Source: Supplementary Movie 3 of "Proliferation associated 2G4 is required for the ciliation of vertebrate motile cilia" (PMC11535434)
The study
The authors use antisense morpholinos to lower the protein Pa2G4 in Xenopus laevis embryos and study motile cilia, including those of multiciliated cells in the larval epidermis.

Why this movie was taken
It is one of three high-speed recordings of multicilia, one per condition: control morpholino (Movie 1), Pa2G4 morpholino (Movie 2) and this one, labelled "rescue", meaning Pa2G4 morpholino injected together with wild-type Pa2G4 mRNA. The label names the treatment, not the outcome. Embryos were recorded at stage 32 on an upright microscope with a digital CMOS camera. The image is a single greyscale panel; no fluorescent marker is described for it, and the light mode is not stated. Recording was at 300 frames per second, 1500 frames over 5 s; the printed clock runs from 0.00 to 4.99 s. The file has only about 500 distinct frames, so many are repeats. Scale bar 5 µm.

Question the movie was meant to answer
Do the cilia of a multiciliated cell move in this condition, and if so, how (speed, regularity, coordination)?

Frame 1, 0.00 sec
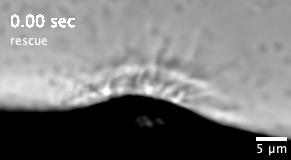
A multiciliated cell in the larval epidermis is seen in profile, its apical surface bulging into the surrounding water and carrying a dense tuft of motile cilia. In Xenopus generally, such a cell bears about a hundred or more cilia, each growing from a basal body anchored in the apical actin network. Dynein arms slide the axonemal doublets to bend each cilium through a fast effective stroke and a curled recovery stroke, typically some tens of times per second. Aligned basal bodies and hydrodynamic coupling make the strokes share a direction and pass as metachronal waves, driving fluid over the skin.

Here Pa2G4 was knocked down and wild-type mRNA supplied alongside, so the movie tests whether restored protein supports ciliary beating; the comparison needs Movies 1 and 2.

The cell clearly has cilia: fine unlabelled shafts crowd the dome, several leaning the same way on one flank, and a few faint ones reach roughly 10 µm above it. A layer of overlapping shafts lies about 4 µm above the surface, probably cilia bent over at different stroke phases. That mix of upright and bent shapes fits beating, but stationary, disordered cilia could look similar, so one frame cannot establish movement, rate or coordination.

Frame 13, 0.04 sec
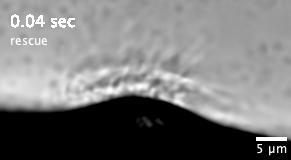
The cilia of this cell are motile: they redraw their shapes within hundredths of a second while the cell's apical dome stays put, so drift of the embryo cannot explain the change. From 0.01 to 0.03 s long shafts fan outward, near upright over the crown and stretched low along one flank. By 0.04 s most of that extended fan has gone, leaving a few faint, slanted shafts above a low, crowded tuft. Dynein-driven bending probably carries cilia between extended and folded parts of the stroke here. Neighbouring cilia keep similar, gradually changing angles, which suggests local coordination, although the curved surface would also splay them.

The layer within about 5 µm of the skin is not a fixed optical edge. Its fine structure slides toward the gentler flank by about 0.8 µm every 0.01 s (roughly 80 µm/s), so it is made of moving cilia, probably bent over and returning in their recovery strokes. The tall shafts cannot be followed individually between these samples, so beat rate and regularity remain open.

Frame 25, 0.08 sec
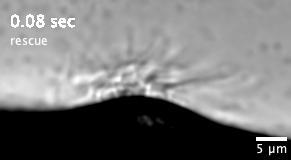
The cilia on the steeper flank now swing as a group away from the crown. A bundle of shafts rises obliquely at 0.05 s, tilts lower and reaches further out at 0.06 and 0.07 s, and by 0.08 s lies nearly parallel to the general skin plane, extending roughly 10 µm into the water. This steady tilt of about 30° in 0.03 s is probably the late part of the effective stroke, when dynein drives a nearly straight cilium through the water; different cilia passing in succession could look similar.

The two layers of the tuft move in opposite directions. Shafts 7–10 µm above the skin shift toward the steeper flank at about 250 µm/s, while the bent cilia 2–5 µm up slide back toward the gentler flank at about 100 µm/s. A fast, extended sweep outward above a slower, folded return near the skin is what an effective and a recovery stroke should produce.

Cilia over the crown stand upright at 0.08 s while those on the flank are laid out, a phase gradient that fits metachronal coordination, though surface curvature contributes. The return of an extended fan may come from other cilia, so it does not yet give a beat rate.

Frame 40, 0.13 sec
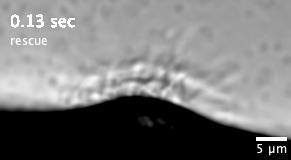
The cilia on the steeper flank complete their sweep and then fold, while those over the crown follow later in the same direction. The flank bundle, level with the skin at 0.09 s, points down along the slope by 0.10 s, then its reach shortens through 0.12 s, probably as the cilia enter the curled recovery stroke; bending out of the focal plane would also shorten them. Crown cilia stand tall at 0.09–0.10 s and the shafts seen there at 0.12–0.13 s lean toward that flank. This shared direction, with the crown lagging, strengthens the case for a metachronal phase difference, although individual cilia are not traceable. If the order is real, the wave of activity runs against the effective stroke, which would make it antiplectic.

By 0.13 s most cilia lie in low, arched layers over the dome, and this layer is still sliding toward the gentler flank at about 100 µm/s, as folded cilia in recovery should. A similar low state was present at 0.04 s, but different cilia may be down each time, so the 0.09 s between them is not a secure beat period. The extent of rescue cannot be judged from this cell alone.

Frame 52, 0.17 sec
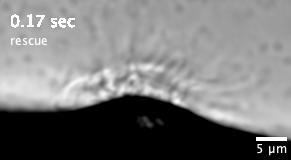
The multiciliated cell begins another coordinated stroke, and both halves of the beat can now be recognised. On the gentler flank, long shafts lean away from the crown at 0.14 s and stand nearly upright at 0.15 s. The upright shafts then appear about 4–5 µm nearer the crown at 0.16 s, either the same cilia swinging or neighbours following in turn. On the steeper flank, cilia go from oblique to nearly level between 0.14 and 0.17 s, again sweeping away from the crown.

Low on the gentler flank, a hooked outline bulges outward by about 2 µm from 0.15 to 0.17 s, opposite to the tall shafts. This probably marks recovery strokes, in which a bend travels up each axoneme and draws the cilium back close to the skin, limiting backward flow. It fits the folded layer, which keeps sliding toward the gentler flank.

The steeper-flank cilia were last level at 0.08–0.09 s, so laid-out shafts reappear there after roughly 0.08 s. That need not be one beat: neighbouring groups out of phase could reach the same posture in turn, and a period of about twice that length is still possible.

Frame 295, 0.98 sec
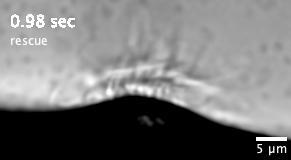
The cell's ciliary beating is sustained, and its rhythm can now be read. After roughly 0.8 s more, the cilia still alternate between tall, extended shafts and a low, folded layer, with similar reach and no stalled patch visible, so dynein activity and its ATP supply appear to be holding up. Since the start the folded layer has returned to a similar pattern, in the same place, about every 0.17 s, which is about 6 beats per second by the printed clock. Similarity is low at 0.08–0.09 s, so the shorter spacings seen earlier probably came from cilia groups at different phases.

The stroke polarity is unchanged. The recovery hook on the gentler flank bulges outward at 0.87–0.89 s and is gone by 0.92 s; tall shafts then rise near that side of the crown at 0.94 s and lean toward the steeper flank at 0.96 s, as expected if recovery gives way to the effective stroke. The leaning crown fan of 0.81 s recurs at 0.96 s, close to one beat. At 0.98 s short, closely spaced stripes run from the crown to the arched layer, probably proximal shafts of neighbouring cilia bending at similar heights.

A small dark body, probably a particle caught among the cilia, moves about 6 µm from the crown toward the steeper flank at 0.27–0.31 s. Cargo within the tuft can therefore also be carried in the effective direction.

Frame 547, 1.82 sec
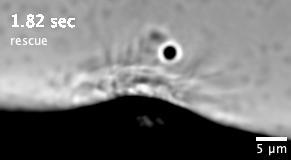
The cell's ciliary beating now shows a mechanical result: directional fluid flow. A particle about 2 µm across, probably passive debris, enters from the gentler flank at 1.65 s and passes over the crown toward the steeper flank, the direction already assigned to the effective stroke. It covers about 27 µm in 0.17 s, averaging about 160 µm/s.

It is pushed in pulses rather than smoothly. It speeds up from about 100 to 200 µm/s at 1.73 s over the gentler flank, drops to about 110 µm/s at 1.75–1.76 s, and reaches nearly 300 µm/s at 1.79 s above the crown before slowing again. Successive groups of cilia making their effective strokes as it goes by would produce such pulses, and this ties the flow to this tuft more closely than a steady stream from neighbouring cells would. Tips may also strike the particle directly, since it passes about 8 µm above the surface, within reach of the tallest shafts.

A fainter companion shifts from behind the particle to above and behind it, perhaps tumbling in shear.

The folded layer still repeats about every 0.16 s. The tuft is thus coordinated enough to move fluid, but one particle cannot quantify rescue without control and knockdown recordings.

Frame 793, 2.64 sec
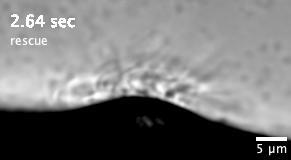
The tuft now carries one particle over its tips and another through its own cilia. The large particle gets a further push to about 300 µm/s at 1.88 s, well down the steeper flank, then slows to about 80 µm/s by 1.93 s as it leaves reach of the cilia.

A smaller particle, at most about 2 µm across, shows what happens lower down. It creeps along the gentler flank 3–4 µm above the skin from 2.20 s at about 70 µm/s and enters the tuft near 2.30 s. It then crosses the crown inside the folded layer at 2.36–2.41 s, and is thrown off the steeper flank at about 200–250 µm/s by 2.46 s. The cilia at its height mostly slide the opposite way, so net transport follows the effective stroke even within the recovery layer, probably because extending shafts sweep through it or push the particle directly.

Below the crest it sinks to within about 1 µm of the skin and moves nearly 2 µm back toward the crown between 2.47 and 2.50 s. It then shifts about 3 µm downslope and from 2.58 s stays almost still against the epidermis. Recovery strokes probably cause the brief backflow. Mucus may hold it, but none is visible.

The beat itself is unchanged: the folded layer repeats about every 0.17 s, and steeper-flank cilia again go from oblique to level to downslope at 2.58–2.62 s.

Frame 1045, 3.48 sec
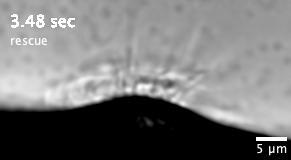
The cell is still beating with the same polarity about 0.7 s later. Extended shafts rise over the steeper flank at 3.31 s, lean from the crown toward that flank at 3.39 s, and stand again over the crown and steeper flank at 3.48 s. The two upright postures are 0.17 s apart, matching the interval at which the folded layer repeats here, so the lean at 3.39 s is better read as another phase of one beat of about 6 Hz, or as another group of cilia.

The beats are not identical. Around 3.35–3.37 s the folded layer is low and patchy, but at 3.42–3.44 s it forms smooth arches that lift to about 6 µm, before upright shafts appear at 3.48 s. This is probably recovering cilia uncurling into their next effective stroke, with phase spread or out-of-plane bending varying between beats.

The small particle resting on the steeper flank at 2.64 s does not stay put. It slides a further 4 µm or so down the skin by about 2.84 s, at roughly 20 µm/s, and is then lost from view. Flow is slow right against the epidermis, so weak ciliary flow is enough to explain this; if mucus held the particle, it did so only briefly.

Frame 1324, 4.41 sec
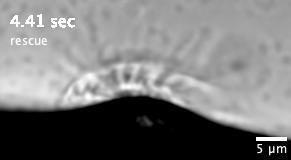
The tuft is still beating after more than 4 s with unchanged polarity, so the axonemes show no sign of running down. The extended shafts still travel toward the steeper flank and the folded layer toward the gentler one, at the same speeds as early on, and the folded pattern repeats about every 0.16 s. Crown cilia stand tall at 4.26 s and lean toward the steeper flank by 4.28 s; tall shafts reappear toward the gentler flank at 4.35 s and lean the same way at 4.37 s. These sit about half a beat apart and in different places, so they are probably different groups striking in turn.

By 4.41 s the recovery hook is back on the gentler flank, and the crown shows the striped arch last noted at 0.98 s. Proximal shafts there are probably bending at similar heights, a sign of local synchrony; the layer is more jumbled at 4.28–4.30 s, so coordination varies within the beat.

A blurred particle, probably outside the focal plane, crosses the whole tuft. It approaches from the gentler flank at roughly 120 µm/s and passes about 7 µm above the crown at 4.36 s. It reaches about 400 µm/s at 4.39–4.40 s over the steeper flank, then falls to about 200 µm/s by 4.42 s. This supports continued directional pumping, with an extra push beside this tuft.

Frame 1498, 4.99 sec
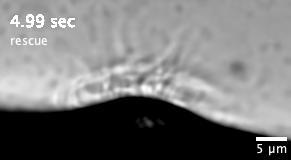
The cell is still pumping fluid in the same direction at the end of the recording. A blurred particle beside the gentler side of the crown at 4.82 s passes about 6 µm above the crest at 4.88 s and continues along the steeper flank, covering roughly 22 µm in 0.17 s (about 130 µm/s). It averages about 170 µm/s from 4.84 to 4.91 s, then about 100 µm/s beyond the crown, with a second, weaker quickening near 4.94–4.95 s. Like the large particle before it, it moves in pulses while within reach of the cilia, which supports local thrust from effective strokes, though neighbouring cells may contribute.

Crown cilia rise obliquely at 4.82 s and lean by 4.84 s; upright shafts reappear at 4.97 s and lean the same way at 4.99 s. Between 4.91 and 4.95 s folded cilia dominate, with no clear tall crown fan. This is one crown cycle of about 0.15 s, in keeping with the folded layer, which repeats here every 0.16 s and more clearly than in earlier stretches. The rate is therefore still about 6 Hz by the clock, with no slowing.

This treated cell sustains directional, locally coordinated beating for 5 s; the extent of rescue needs the other two conditions.

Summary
A multiciliated skin cell pumps water by bending its many cilia through a fast, extended effective stroke and a slower, folded recovery stroke, probably driven by axonemal dynein. The two strokes occupy different layers. Shafts 7–10 µm above the skin sweep toward the steeper flank at about 250 µm/s, while bent cilia 2–5 µm up slide back toward the gentler flank at about 100 µm/s, from the first tenth of a second to the last. Flank cilia sweep level and then downslope at 0.05–0.10 s, and crown cilia follow by 0.13 s; hooked recovery shapes appear at 0.15–0.17 s. The folded pattern returns to the same place every 0.16–0.17 s in every part of the movie, about 6 beats per second by the printed clock, with no stall and no slowing. Beating moves fluid: particles cross toward the steeper flank over the tips (1.65–1.95, 4.33–4.43 and 4.82–4.99 s) and even through the tuft (2.30–2.46 s).

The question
The cilia of this rescue cell do move: they beat for all 5 s, in one direction and with local coordination. The rhythm is steady on average at about 6 Hz, though beats differ in shape and individual cilia cannot be traced. Postures that recur after 0.08–0.09 s are probably different groups of cilia, because the tuft as a whole does not repeat at that interval. The rate rests on the clock. If the roughly 500 distinct images were really consecutive frames taken at 300 per second, all rates and speeds would triple, to about 18 Hz, nearer the 25 Hz assumed for Xenopus cilia in other work (PMC12019409). Metachronal waves are known in this epidermis (PMC9018822) and are likely here, with the crown lagging the downstream flank, but are not proven.

The companion recordings help. The control cell also has a folded layer that moves against the extended shafts, and repeats about every 0.24 s (4 Hz on the same clock). The knockdown cell holds its cilia upright and nearly still, with no recurring stroke. The rescue cell therefore resembles the control in its manner of beating. With one cell per condition, neither the extent of rescue nor the difference in rate can be judged.

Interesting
First, particles are pushed in pulses. The large one peaks at about 200, 300 and 300 µm/s (1.73, 1.79 and 1.88 s) with drops to about 110 µm/s between, then slows to about 80 µm/s by 1.93 s, beyond the tuft. Successive groups of cilia probably strike it or the water around it as it passes. I am fairly sure the thrust is local; tracking many beads at different heights while following the stroke phase would test it.

Second, a particle travelled through the folded layer toward the steeper flank (2.30–2.46 s) while the cilia at that height mostly slid the other way. Effective strokes may dominate net transport even near the skin, or extending shafts may have pushed the particle directly. I am unsure; near-wall bead tracking would separate these.

Third, close to the skin that same particle stepped nearly 2 µm backward (2.47–2.50 s), paused at about 2.58–2.64 s, and then slid slowly downslope until about 2.84 s. Recovery strokes may drive near-surface backflow and mucus may hold particles briefly. This rests on one particle; labelled mucus would test it.

